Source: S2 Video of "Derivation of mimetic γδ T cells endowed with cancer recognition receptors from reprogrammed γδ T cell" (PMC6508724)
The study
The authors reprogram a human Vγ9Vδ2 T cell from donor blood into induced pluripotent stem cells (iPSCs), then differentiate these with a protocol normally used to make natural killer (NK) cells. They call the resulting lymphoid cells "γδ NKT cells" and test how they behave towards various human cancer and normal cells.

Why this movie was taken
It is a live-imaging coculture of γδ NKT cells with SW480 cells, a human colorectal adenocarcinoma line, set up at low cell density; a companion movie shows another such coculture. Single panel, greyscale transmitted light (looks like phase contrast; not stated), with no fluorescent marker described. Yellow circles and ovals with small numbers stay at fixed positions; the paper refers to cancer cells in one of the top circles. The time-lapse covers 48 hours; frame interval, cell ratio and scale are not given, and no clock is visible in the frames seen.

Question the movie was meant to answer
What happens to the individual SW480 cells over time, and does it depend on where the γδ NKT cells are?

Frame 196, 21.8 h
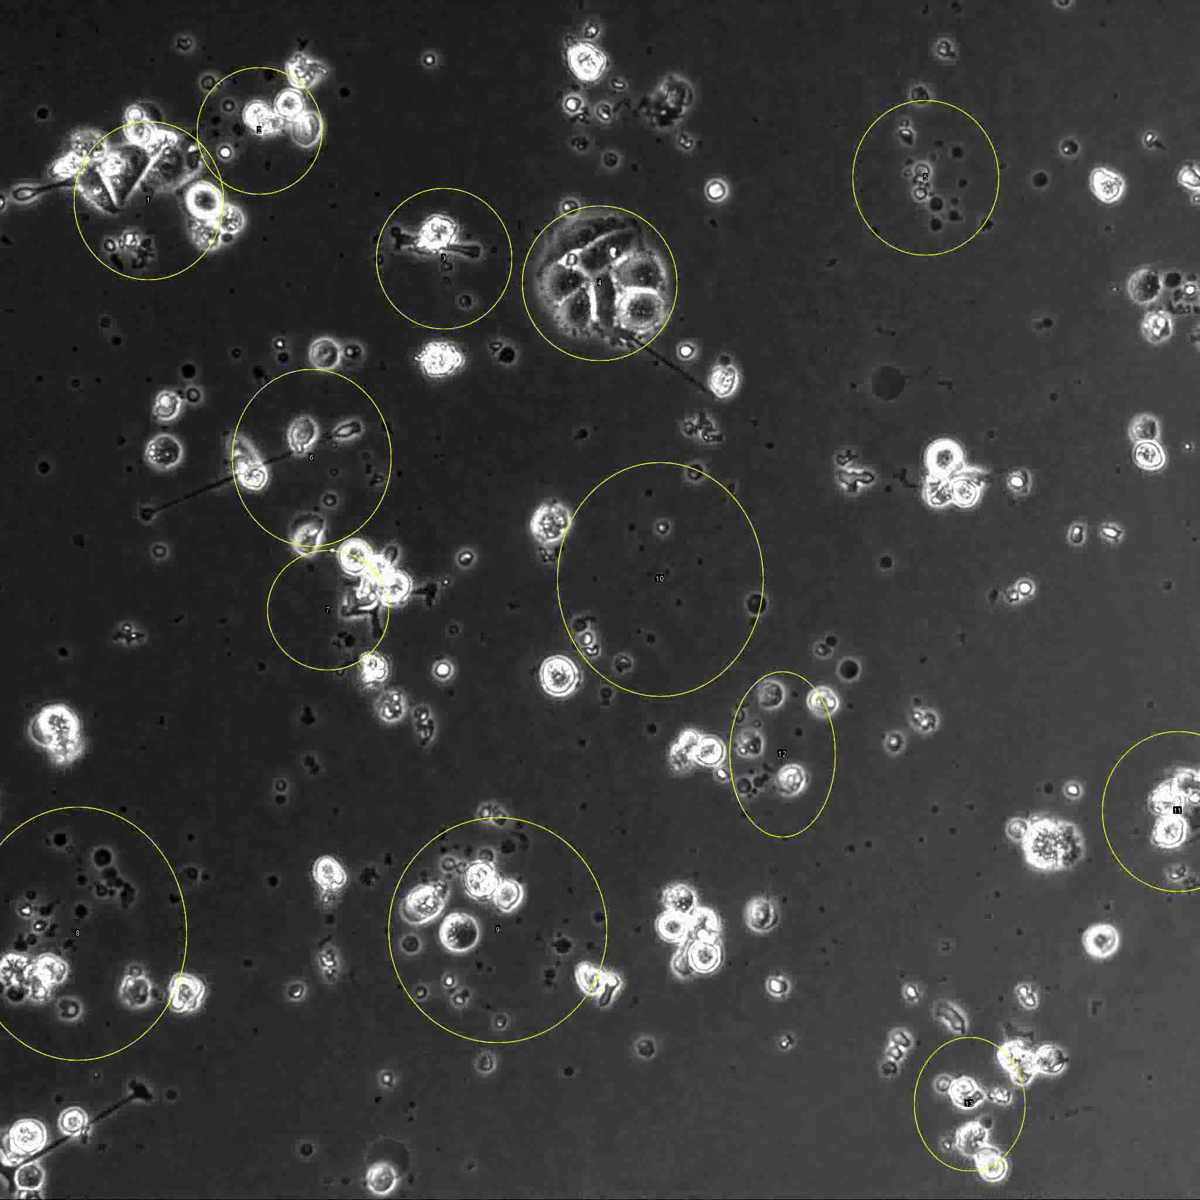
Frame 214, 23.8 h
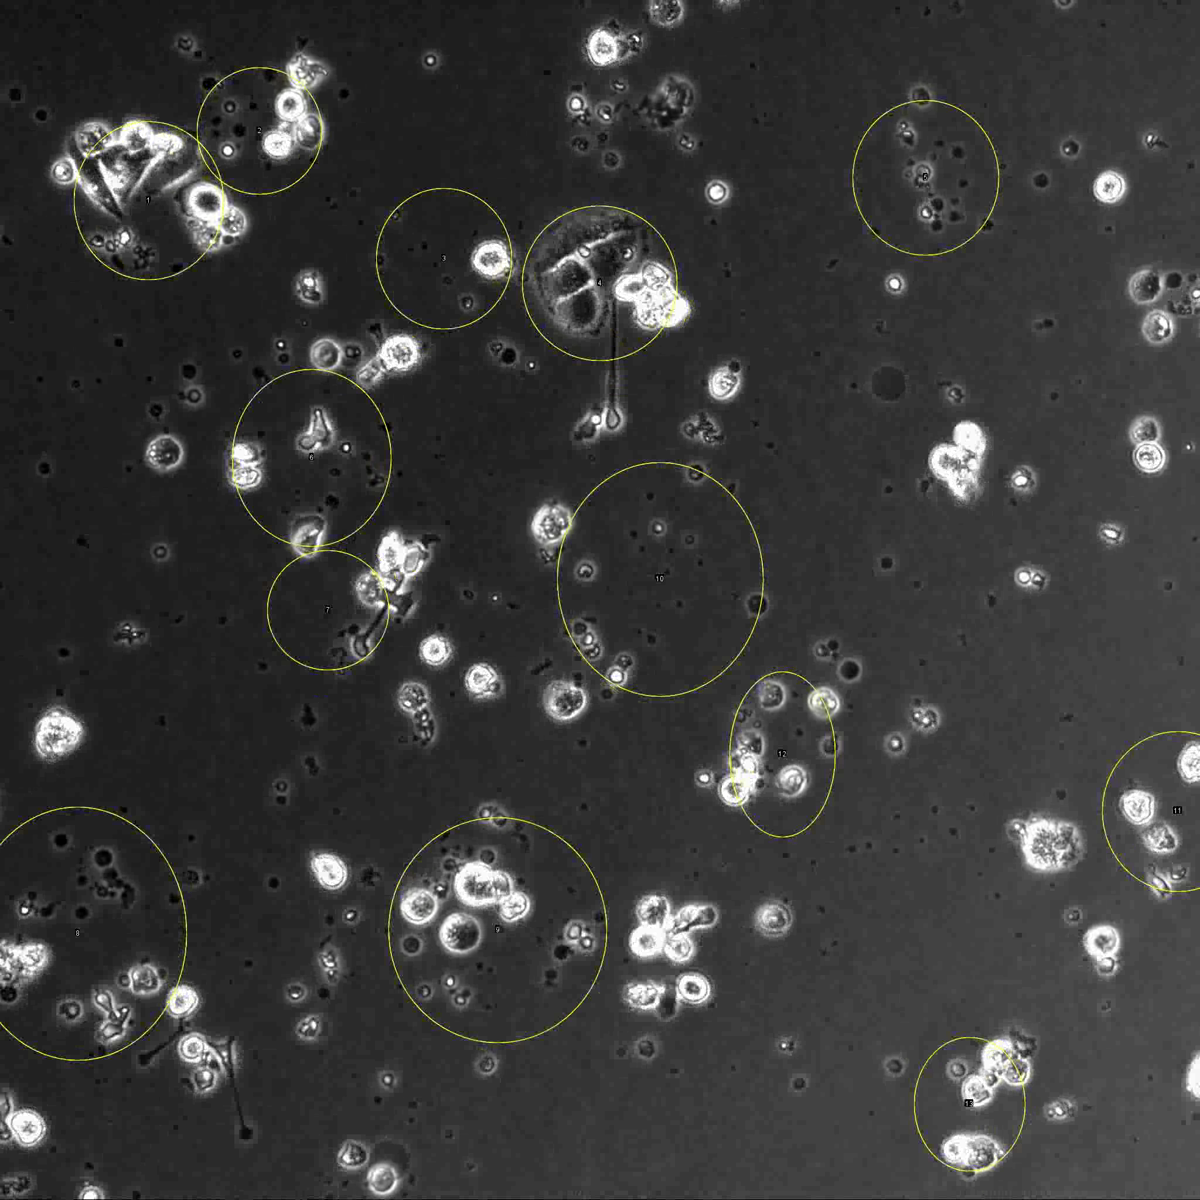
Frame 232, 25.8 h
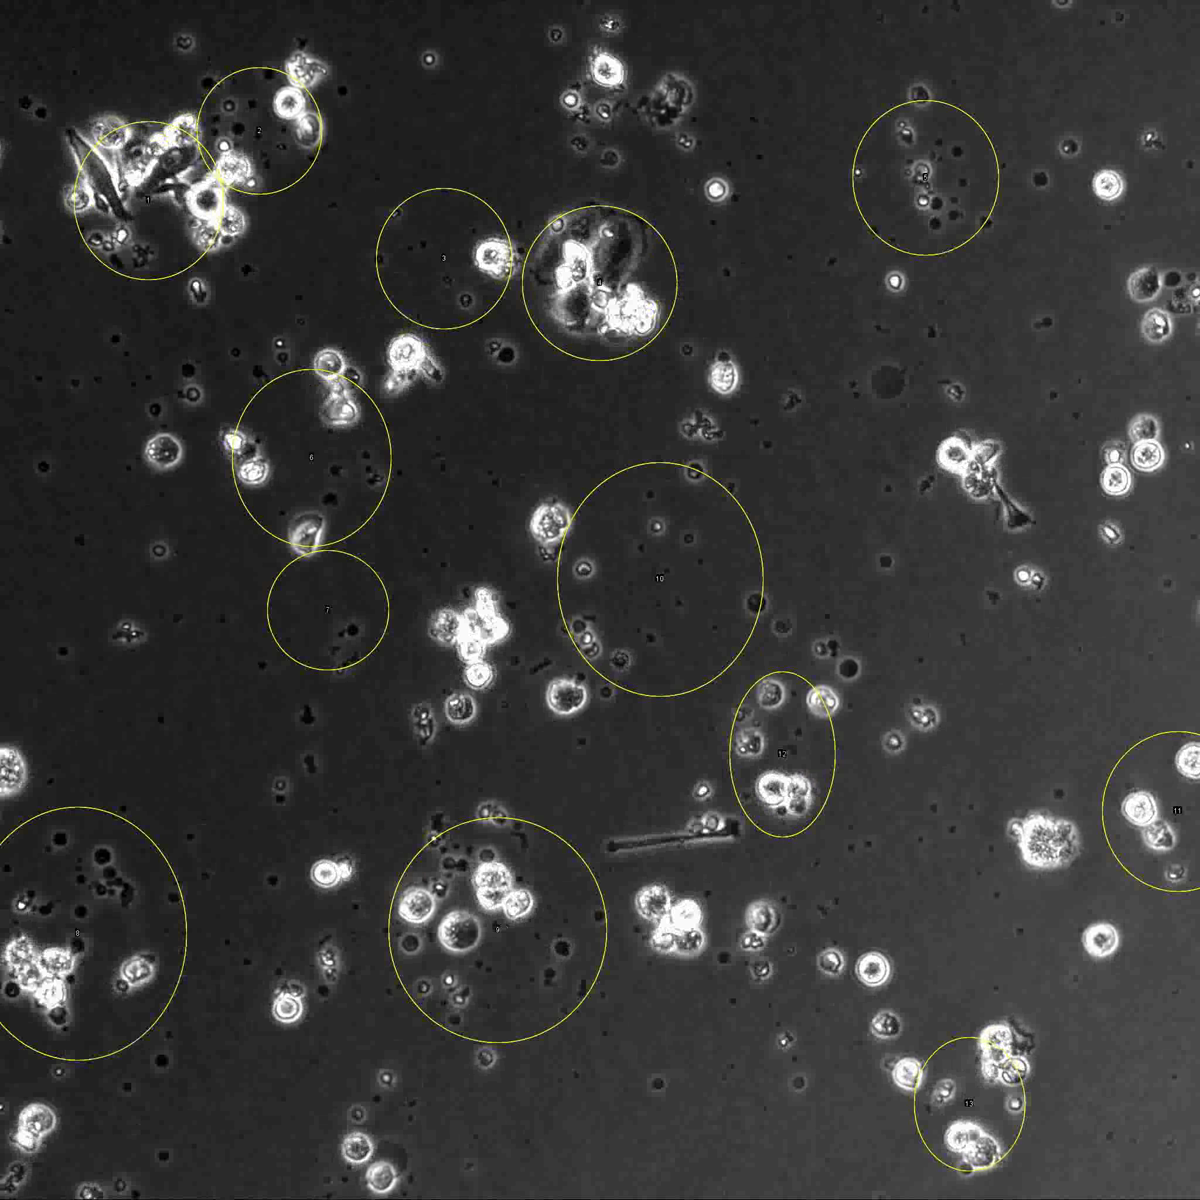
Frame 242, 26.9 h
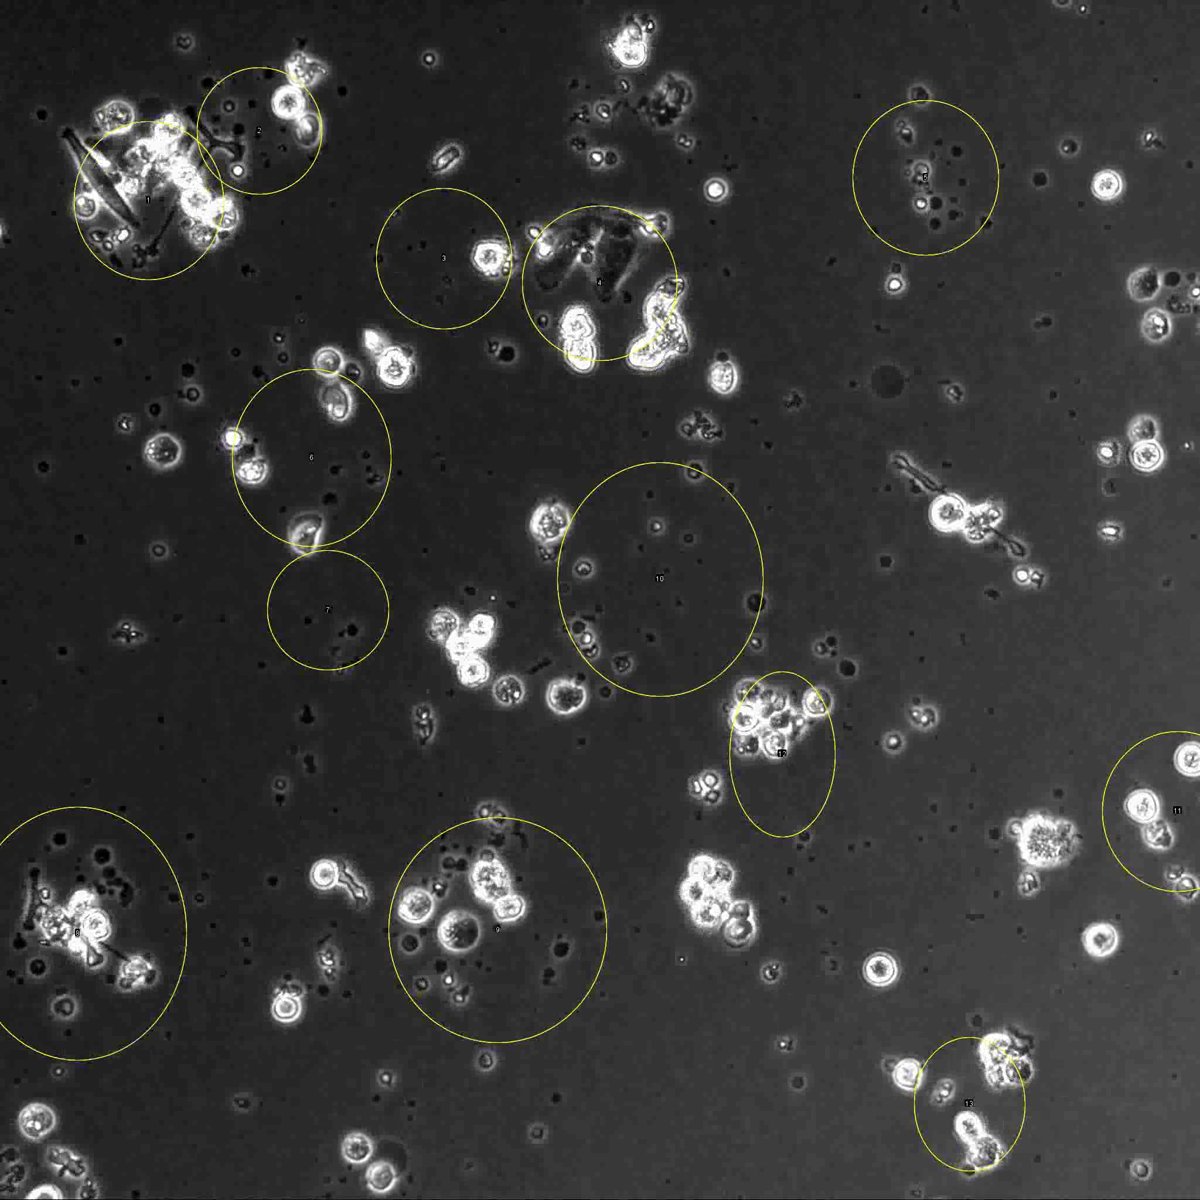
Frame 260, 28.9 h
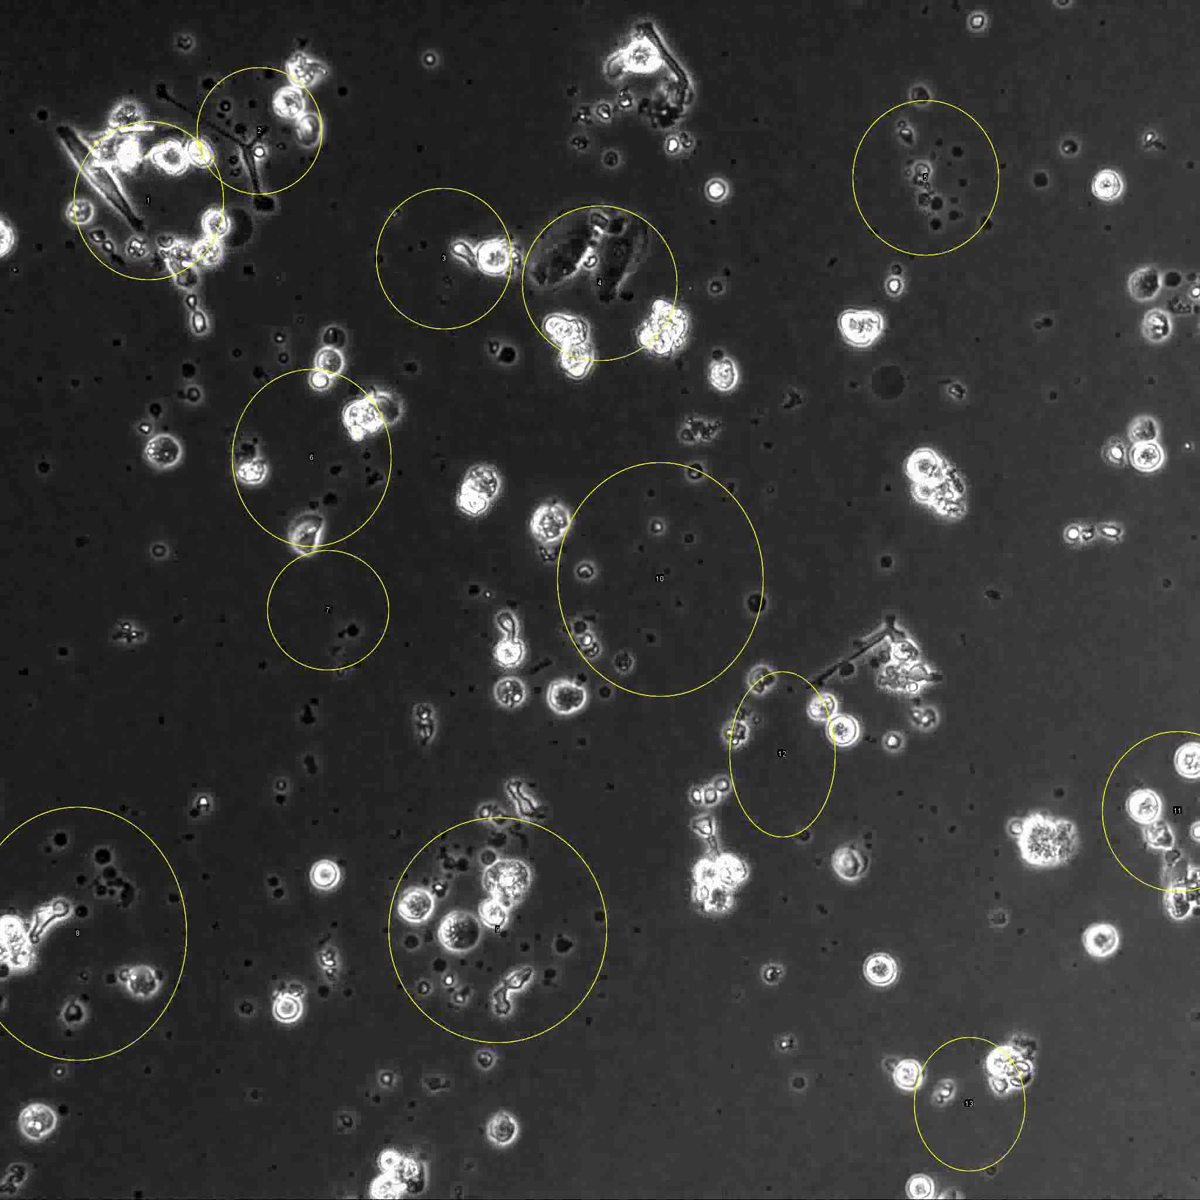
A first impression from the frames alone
Rounded bodies ride mid-span on a two-footed stretched form, and one is then relocated in a single jump. Seen: in island 3 a compact granular body sits in the middle of a thin form with a foot at each end. One foot reaches island 4, the form disappears, and the body is at the edge facing island 4, where it stays for hours. The same arrangement recurs elsewhere, with two bright round cells mid-span on a long two-footed form. Inference: a lymphoid cell may anchor at both ends, release one, and recoil with its cargo, a stretch-and-snap mode of transporting target remains. The main alternative is that the bright body is the soma of the stretched cell itself, so the jump would be ordinary bipolar migration with no cargo. Either reading is unusual for a cytotoxic lymphocyte.

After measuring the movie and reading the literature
Stretched cells sometimes tow dead tumour cells
In this culture, thin cells that look like the killer lymphocytes stretch between two feet with a rounded body stuck to their middle, and in two of nine cases viewed the body was moved a long way in about ten minutes and stayed there when the stretched form vanished.

What cannot be settled comes first. The movies carry no colour label and are sampled about every 10 minutes, so neither the identity of the thin cells nor elastic recoil can be tested, and there is no control movie without lymphocytes.

Within those limits, the reader's observation is real. Rounded bodies sit in the middle of thin two-footed forms at both places named, and in island 3 one body is moved in a single step. One frame in three is a duplicate, so the step took up to about 10 minutes.

In island 3 the body is cargo, not the belly of the stretched cell. Followed backwards it is the island's tumour cell, which shrinks and rounds up while thin cells visit it. Afterwards it stays put for about 8.6 hours while a thin cell moves along island 4. Thin two-footed forms with no rider are common. This identity is shown for one event only.

The mechanics fit one-sided release. From frame 196 to 200 the form grew from about 86 to 241 px while the body barely moved. One interval later the form was gone and the body had moved 70 px towards the foot on island 4. At the top of the field another body moved 202 px in one interval while a speck near its path stayed still, which argues against flow.

The pattern is not general. Of nine mid-span rider events I viewed, two ended in lasting relocation, one clump left the field, one body moved and partly returned, four showed no lasting move, and one is unresolved. The reader's second site is among the four: the pair moved 37 px and came back. Other measurements also weaken the snap reading. The 202 px case first drifted 91 px the other way, its anchoring foot is inferred from where the body went, and its area differs by 29 percent across the jump. The island-3 corpse had moved about 39 px earlier, mostly before any two-footed form was seen. Fast crawling with a stuck load explains much of this.

The companion movie shows riders too, including a clump displaced along a form, but by eye only.

The source paper uses the movies for killing alone in the passages I read, and Fig 5 has no images. Activated NK cells were already noted to drag targets, as data not shown. What remains new is modest: a load carried mid-span, with a measured move when the form vanishes.

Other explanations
1. The body is the soma of the stretched cell. For: a rounded soma could look alike, and in B and in the smaller bodies elsewhere it was not excluded. Against, for A: traceback to the tumour cell, rider-free forms, later separation. About 0.05 for A, 0.15 for C (a thin cell arrives with the body at 172-176, a check, but the body was not traced to an island), undetermined for the others.

2. Ordinary crawling that tows a stuck corpse, with no stored tension. For: C's slow drift before its jump, A's earlier 39 px shift under contact, and the large distances these cells cover per interval. Against: in A the body was still during extension and moved in the interval in which the form vanished. About 0.4; not separable at 10 min sampling.

3. Flow, stage shift or splice. Against: no drift, and untethered neighbours moved less than 1 px. Under 0.02.

4. Wrong linking across the gap. Against: A 1117 vs 1193 px in area, C 930 vs 1201 px, and the old position is empty. The C area differs by 29 percent, which is a point for this rival. About 0.04 for A, 0.1 for C.

5. A nanotube between two cells. Against: broad motile feet on the dish and rider-free whole forms. About 0.05.

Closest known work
PMC3945532 (opened, keyword passages), IL-2-activated human NK cells. Same: elongated activated cells, long attachment after conjugation (110 min on average), and NK cells that 'occasionally' dragged target cells along (data not shown). Left as new here: the load sits mid-span on a two-footed form, and a measured displacement coincides with loss of that form (2 of 9 events). Dragging itself is not new.

PMC3480409 (opened, keyword passages), NK membrane nanotubes. Same: long thin NK-target links. Different: a nanotube joins two cells; here the thread appears to be one whole cell with feet on the dish.

PMC3428288, PMC2808253 (found, not opened): T-cell uropod and rear contraction, the likely general mechanism.

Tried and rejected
A first dark-line detector fired on borders (12,502 hits) and was discarded. A second gave 39 strong main-movie candidates; it listed B and C but missed A, so it is incomplete and no rate is claimed. S1 detection only chose places to look. Dropped: relocation as the usual outcome (4 of 9 against); B as a clean relocation; corpses being delivered to living islands (only A fits, C ends in debris); flow, drift and splice. The two matching angles are not offered as a statistical test, since events were chosen by eye and C's foot is inferred. Searches on elongated bipolar lymphocytes and snap-back returned nothing relevant, weak evidence of absence.

